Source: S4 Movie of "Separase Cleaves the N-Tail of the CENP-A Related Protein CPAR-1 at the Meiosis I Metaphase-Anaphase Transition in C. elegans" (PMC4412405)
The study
C. elegans has two proteins related to the centromeric histone CENP-A, called HCP-3 and CPAR-1. The authors film GFP-tagged versions in living oocytes and embryos to follow how CPAR-1 behaves on chromosomes from oocyte meiosis to embryonic mitosis, and test what controls it.

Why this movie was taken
It shows a mutant CPAR-1 in one oocyte during meiosis I, to be compared with the unmutated protein filmed separately. Strain OD180 expresses, from the pie-1 promoter, CPAR-1 with GFP on its N-terminus and two amino acid changes in the N-terminal tail (E68L;R71Q), in a motif resembling a cleavage site for the protease separase. Single panel, greyscale: the bright signal is GFP::CPAR-1 E68L;R71Q, which marks chromosomes. There is no separate DNA marker in this movie. Each frame is a maximum projection of 5 planes 2 µm apart (8 µm in all), taken every 20 s; 31 frames, about 10 min. Field 13.1 x 13.1 µm, anterior to the left. No clock or scale bar is evident in the frames seen.

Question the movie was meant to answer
How do the position and brightness of the mutant GFP::CPAR-1 signal on chromosomes behave over meiosis I?

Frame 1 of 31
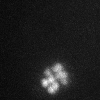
A C. elegans oocyte is in meiosis I, the division that separates homologous chromosomes. It carries six bivalents, paired homologs held together by crossovers and cohesin, on a spindle built without centrosomes. In earlier work on these oocytes, the spindle shifts and rotates at the cortex, then separase cleaves cohesin at anaphase onset; one homolog set goes to the first polar body and the other stays in the egg. The chromosomes are holocentric, and CENP-A is largely dispensable for their meiotic segregation, so CPAR-1's role here is not obvious.

The experiment asks whether separase also acts on CPAR-1's tail. GFP sits on the N-terminus, so a cut in the tail could release it from chromatin while leaving the histone behind. If the mutated motif is needed for such a cut, this mutant should keep its GFP through anaphase.

For now, mutant CPAR-1 is loaded on the condensed chromosomes, which form a compact, lobed cluster about 4 µm across, with little signal in the surrounding cytoplasm. Lobes overlap in projection, so six bivalents cannot be counted. The oocyte is probably in prometaphase or metaphase I. The dark cleft through the cluster may lie between bivalents or between aligned homologs; with the spindle unlabelled, one frame cannot exclude very early anaphase.

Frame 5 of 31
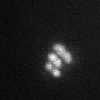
The bivalents are becoming more ordered while homologs apparently stay joined, so the oocyte is probably still moving through prometaphase toward metaphase I. Over about 80 s, the lobed cluster resolves into roughly parallel tiers: a continuous bar about 3 µm long, a shorter row beside it, and two smaller bodies beyond. Microtubules and chromosome-bound motors are probably aligning the bivalents, but a spindle rolling toward a side view would also make tiers line up in projection.

The bar stays about 1.9 µm from the rest of the set over the last 40 s, which argues against the early anaphase I left open before. The cleft beside it more likely lies between neighbouring bivalents than between homologs; each tier could then be one or more bivalents stretched along the spindle, with any homolog boundary running across the tiers.

The whole set also shifts about 2.5 µm, mostly in the last 20 s. Spindle movement could do this, as could movement of the oocyte; no cortex is visible to decide.

Mutant CPAR-1 stays on every chromosome mass without clear loss. Before separase acts, that retention does not yet test the mutation.

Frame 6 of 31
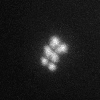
The bivalents are still being repositioned on the meiosis I spindle, and homologs show no sign of segregating. In 20 s, the continuous bar resolves into two broad masses joined by a dimmer bridge, so the bar probably contained at least two chromosome bodies seen overlapping or edge-on. They may be tilting individually as microtubules and chromosome-bound motors adjust them, or the whole spindle may be rolling; a projection cannot separate these.

The other tiers keep their arrangement while the set shifts together by about 1 µm, as expected from spindle or oocyte movement. The tiers do not draw markedly apart, which argues against anaphase.

The two masses, the two-lobed row and the two small bodies make three pairs. If each tier lies along the spindle, the two members of a pair are homolog masses facing opposite poles, and the opening in the bar may be their midline; six whole bivalents would be the alternative.

Mutant CPAR-1 remains on all the masses, with no sustained brightness change established, so its response at anaphase is still untested.

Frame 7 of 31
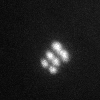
The bivalents are settling into a more regular array on the spindle, still with no sign of homolog segregation. Six chromosome bodies are now distinguishable in three rows of two, because the middle row has resolved into two. The number matches six bivalents only superficially. If the rows lie along the spindle, each row is more likely one or more bivalents, with its two bodies the paired homologs; six bivalents would then give about two overlapping in depth per row.

The two broad masses split from the bar in the last interval have turned lengthwise along their row and nearly rejoin end to end. That opening was therefore reversible, as expected if bivalents tilt under microtubule and motor forces or the spindle rolls, and not a step in separation. The rows sit no farther apart and the two bodies of each row are still only about 1.2–1.5 µm apart, while the whole set shifts by about 0.6 µm, so late prometaphase or metaphase I remains most likely.

Mutant CPAR-1 stays on all six bodies. It looks somewhat brighter and sharper, which chromosomes turning or coming into focus could explain without new loading.

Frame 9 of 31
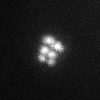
The bivalents are now turning together, as though the spindle is being reoriented as one unit, and homologs still show no segregation. Over 40 s the three rows of two swing about 15° in the same direction and travel roughly 1 µm, while each body keeps its neighbours. That shared motion points to the spindle or the whole oocyte moving rather than bivalents being adjusted one by one. In earlier work, this spindle shortens and rotates perpendicular to the cortex before chromosomes segregate, and the rotation needs dynein (PMC8963883). This could be an early part of that turn, but without a visible cortex or labelled microtubules it remains a guess.

The rows also draw slightly closer, by about a tenth, while the two bodies within each row stay about 1.3–1.4 µm apart. If the rows are bivalents lying side by side, this is tighter packing across the spindle and not shortening along it, although tilt in depth could do the same.

Mutant CPAR-1 stays on all six bodies. The outermost small pair looks dimmer relative to the others, mainly in one of its two bodies, more likely from tilt or focus than from cleavage, since no general loss accompanies it.

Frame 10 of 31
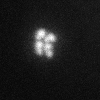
The chromosome set is still turning and travelling as a unit, now somewhat faster, while homologs show no clear separation. In 20 s all three rows tilt the same way, by about 10° on average, and the set moves about 1.2 µm, partly toward the anterior. A meiotic spindle shifting at the anterior cortex could do this, but so could movement of the whole oocyte.

The two bodies in the broad row also reorient, so their long axes now lie across the row instead of along it. Individual bivalents may be tilting, or the spindle may be rolling. The bodies now look like two files of three with a dim gap between them, probably the two homolog sets still held together. The files remain about 1.3 µm apart, and the distance between the outer rows is also unchanged, so anaphase has not visibly begun.

Mutant CPAR-1 remains on every body. The small outer pair stays dimmer than the rest, with only one of its bodies slightly recovered. The total signal is nearly unchanged, so tilt or focus explains this better than cleavage.

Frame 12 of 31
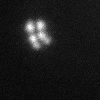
The chromosome set completes another abrupt turn and then mainly travels, with homologs still not visibly separating. All three rows swing together by about 35°, nearly all of it in the first 20 s, and over the full 40 s the set moves about 1.5 µm, partly toward the anterior. Since the turn began, the rows have swung through about 60° in all and now lie within about 20° of the anterior–posterior axis. Such a burst of shared rotation fits the spindle being reoriented, perhaps by dynein, but rolling of the oocyte could produce it too.

The gap between the two files is easier to see, yet they remain about 1.3–1.5 µm apart and the outer rows about 2.4 µm apart, so this is not convincing anaphase.

In each file, the middle and outer bodies now look like two lobes of one elongated body. They are probably neighbouring chromosomes of the same homolog set packing together, with their partners across the gap in the other file.

Mutant CPAR-1 stays on every body. The outer pair is still dimmer and slightly more so, but the total signal holds steady, so the pair is probably tilted or out of focus rather than losing GFP.

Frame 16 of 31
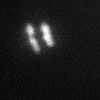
The homologs begin to segregate, marking the onset of anaphase I. The two files stay about 1.4 µm apart for the first 20 s, then draw apart at an increasing pace to about 1.9 µm, while their orientation barely changes. They stay nearly parallel, as expected of two homolog sets moving apart, although tilt in depth could exaggerate the spacing. In other work, separase reaches the chromosomes at anaphase onset, when cohesin is lost (PMC10760073), and microtubules between the sets push them apart (PMC5684144).

The lobes of the posterior set have merged into a bar, while the anterior bar keeps a notch.

Mutant CPAR-1 remains on both sets, and their combined GFP stays within about 5% of its level before separation. This is the informative moment: in the companion film of the unmutated protein, chromosomes lose more than half their GFP in a single frame when the sets are only about 1.5 µm apart. That loss produces no visible cytoplasmic rise, so a quiet cytoplasm is no test here; the signal left on the chromosomes is. The mutant passes the same spacing without such a drop, as expected if the altered motif blocks cleavage.

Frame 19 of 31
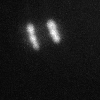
Anaphase I is now well under way: the homolog sets move apart steadily, from about 1.9 to 2.8 µm over 60 s, with each 20 s adding 0.30–0.35 µm, about twice the pace of the first steps. This sustained separation, with the sets still nearly parallel, strengthens the onset called in the last note and makes tilt in depth an unlikely full explanation. Cohesin holding the homologs has presumably been opened by separase, and microtubules between the sets are probably pushing them apart. The pair also shifts briefly as a unit and partly returns, so how much each set moves on its own cannot be told.

The anterior set loses its notch and becomes a more even bar, probably because its chromosomes have drawn into line or turned.

Mutant CPAR-1 keeps its GFP on both sets while separase should be active. The unmutated protein in the companion film loses about nine tenths of its chromosomal GFP within three frames of the drop starting, with its sets still only about 1.6 µm apart. Here the sets are well past that spacing with no such loss. Both dim slightly in the last 20 s, by roughly 5–7%, more like bleaching or focus than abrupt release.

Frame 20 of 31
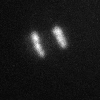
The homolog sets keep separating through anaphase I, from about 2.8 to 3.1 µm apart in 20 s, at a similar or slightly slower pace than before. Both sets stay compact and nearly parallel, with no chromosome visibly lagging between them, which suggests that cohesin between homologs has been released along the whole array.

The pair also moves together by about 1.1 µm, mostly along the length of the bars and partly toward the posterior, and turns about 5°. This shared movement is several times larger than the separation itself, so it probably reflects the spindle or the whole oocyte moving rather than the forces driving segregation.

Mutant CPAR-1 still marks both sets. The anterior set shows two brighter patches and is no dimmer overall, while the posterior set dims by roughly 7%. Such opposite, small changes fit turning or focus better than cleavage, which should strip both sets together, so the tail probably remains intact.

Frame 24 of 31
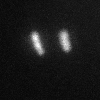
Anaphase I continues, but segregation is slowing: the homolog sets go from about 3.1 to 3.7 µm apart over 80 s, nearly all in the first 60 s, with no measurable gain in the last 20 s. Spindle elongation may be nearing its limit, though tilt in depth could hide further movement.

The sets also stop moving as one rigid pair. The anterior set drifts sideways by about 0.7 µm and returns almost to where it began, without turning. The posterior set drifts out with it but swings farther on the way back, and turns to lie roughly 7° off parallel. The anterior set may be held in orientation near the cortex, where the first polar body would form, leaving the inner set freer to pivot; no cortex is visible to confirm this.

Mutant CPAR-1 stays on both sets. The posterior set dims by about a fifth in the first 40 s, then recovers part of this, while the anterior set hardly changes. Such one-sided and partly reversible dimming fits tilt or focus better than cleavage, so the mutant still appears to keep its GFP well into anaphase.

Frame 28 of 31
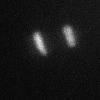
Anaphase I is not over: after a pause of about 40 s, the homolog sets separate again, from about 3.7 to 4.0 µm apart, with most of the gain in the last 40 s. The previous note's suggestion that elongation was near its limit was premature, although changing tilt in depth could mimic both the pause and the restart. Microtubules between the sets are probably still pushing them apart.

The posterior set rocks, tilting steeply and then swinging back, while the anterior set holds its orientation. The sets end more squarely opposite each other, so the linkage between them probably allows the inner set to pivot about an outer set held more firmly, perhaps near the cortex.

Mutant CPAR-1 still clearly marks both sets, but both are now dimmer by a similar amount, about a tenth. A shared, gradual decline fits photobleaching, with focus or slow partial GFP loss also possible. There is no abrupt drop on either set, so most of the GFP-tagged tail probably remains attached.

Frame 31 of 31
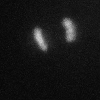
Anaphase I has reached a plateau by the end of the movie: the homolog sets finish about 4.0 µm apart, with no net gain over the last 60 s. Spindle elongation may be near its end, but an earlier pause resumed, and polar body extrusion cannot be seen here. Both sets drift sideways together by about 0.5–0.8 µm, probably with the spindle or oocyte.

The posterior set broadens and bends over the last 40 s, its concave side facing the straight anterior set. Uneven force along its chromosomes could bend it, as could a disc-like array turning in depth.

Mutant CPAR-1 still strongly marks both sets nearly 6 min after separation began. The anterior set dims only slightly, while the posterior set dims and then recovers as it broadens, which points to focus or tilt. Both sets together keep about three quarters of the signal present at anaphase onset. The companion films of CPAR-1 tagged at its other end and of GFP::HCP-3, whose GFP stays on chromatin, fade at least as much, so this slow decline need not mean cleavage. Persistence fits a tail that resists separase, though cleavage is not measured directly.

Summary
In this C. elegans oocyte, a spindle without centrosomes separates homologs in meiosis I, while GFP on the N-terminal tail of mutant CPAR-1 reports whether that tail stays on chromatin. From 0 to 2 min, the lobed chromosome cluster ordered into three rows of two bodies, probably bivalents lying along the spindle, two or so overlapping per row, with homologs facing opposite poles. From about 2:00 to 3:20 the rows swung together through about 60°, ending within about 20° of the anterior–posterior axis, as expected of spindle rotation before anaphase, though oocyte movement could contribute. The two files of homologs stayed about 1.4 µm apart until 4:00, then began to part between 4:00 and 4:20. They were about 1.9 µm apart at 5:00, 3.1 µm at 6:20 and 3.6 µm at 7:20, paused for about 40 s, and reached a plateau of about 4.0 µm by 9 min. The pace was slow at first, then 0.30–0.35 µm per 20 s from about 5:00 to 6:00. Known biology suggests that separase opened cohesin and that microtubules between the sets pushed them apart (PMC5684144). Neither was labelled, and polar body extrusion was not seen.

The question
The mutant signal stays on the chromosomes throughout. It marks all bodies before anaphase, then both homolog sets as they separate, and is still well above the cytoplasm at the end. Total chromosomal GFP is steady through the first 1.5 min of separation (within about 5% to frame 18), then declines slowly to about three quarters of its onset level. In the companion film of the unmutated protein, GFP drops by more than half in one frame and by about nine tenths within three, while the sets are only 1.5–1.6 µm apart. The mutant passes that spacing with no drop, so, comparing one oocyte of each, the changed residues appear necessary for the loss. The absence of a cytoplasmic rise is not informative, because the unmutated protein leaves chromatin without one. The slow late decline resembles, and does not exceed, the fading of CPAR-1::GFP and GFP::HCP-3, which stay on chromatin; bleaching and focus are likely, but slow partial loss cannot be excluded. That separase itself makes the cut requires direct evidence.

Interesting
1. Homologs separate without visible lagging although the tail apparently stays attached. Tail removal may be unnecessary for this step. I am moderately confident, but wild-type CPAR-1 or HCP-3 could mask a defect. Editing the endogenous gene and scoring segregation and embryo survival, with and without HCP-3, would test it.

2. The posterior set changes angle by about 20° and finally bends, while the anterior set keeps its orientation within a few degrees even as it drifts. The outer set may be held near the cortex, leaving the inner one freer. Confidence is low: tilt could mimic this, and curved late-anaphase sets also appear in the GFP::HCP-3 film, so the bend is not special to the mutant. Finer optical sections with membrane and tubulin markers, and disruption of cortical attachment, would test it.

3. Separation pauses at about 7:20–8:00, then restarts, and levels off near 4 µm. In the CPAR-1::GFP film the sets also linger near 4 µm and later reach about 5 µm, so this plateau may not be the end of elongation. Spindle elongation may proceed in phases, or depth tilt may hide steady movement; confidence is low. Three-dimensional distances in many oocytes, with labelled microtubules, would distinguish these.

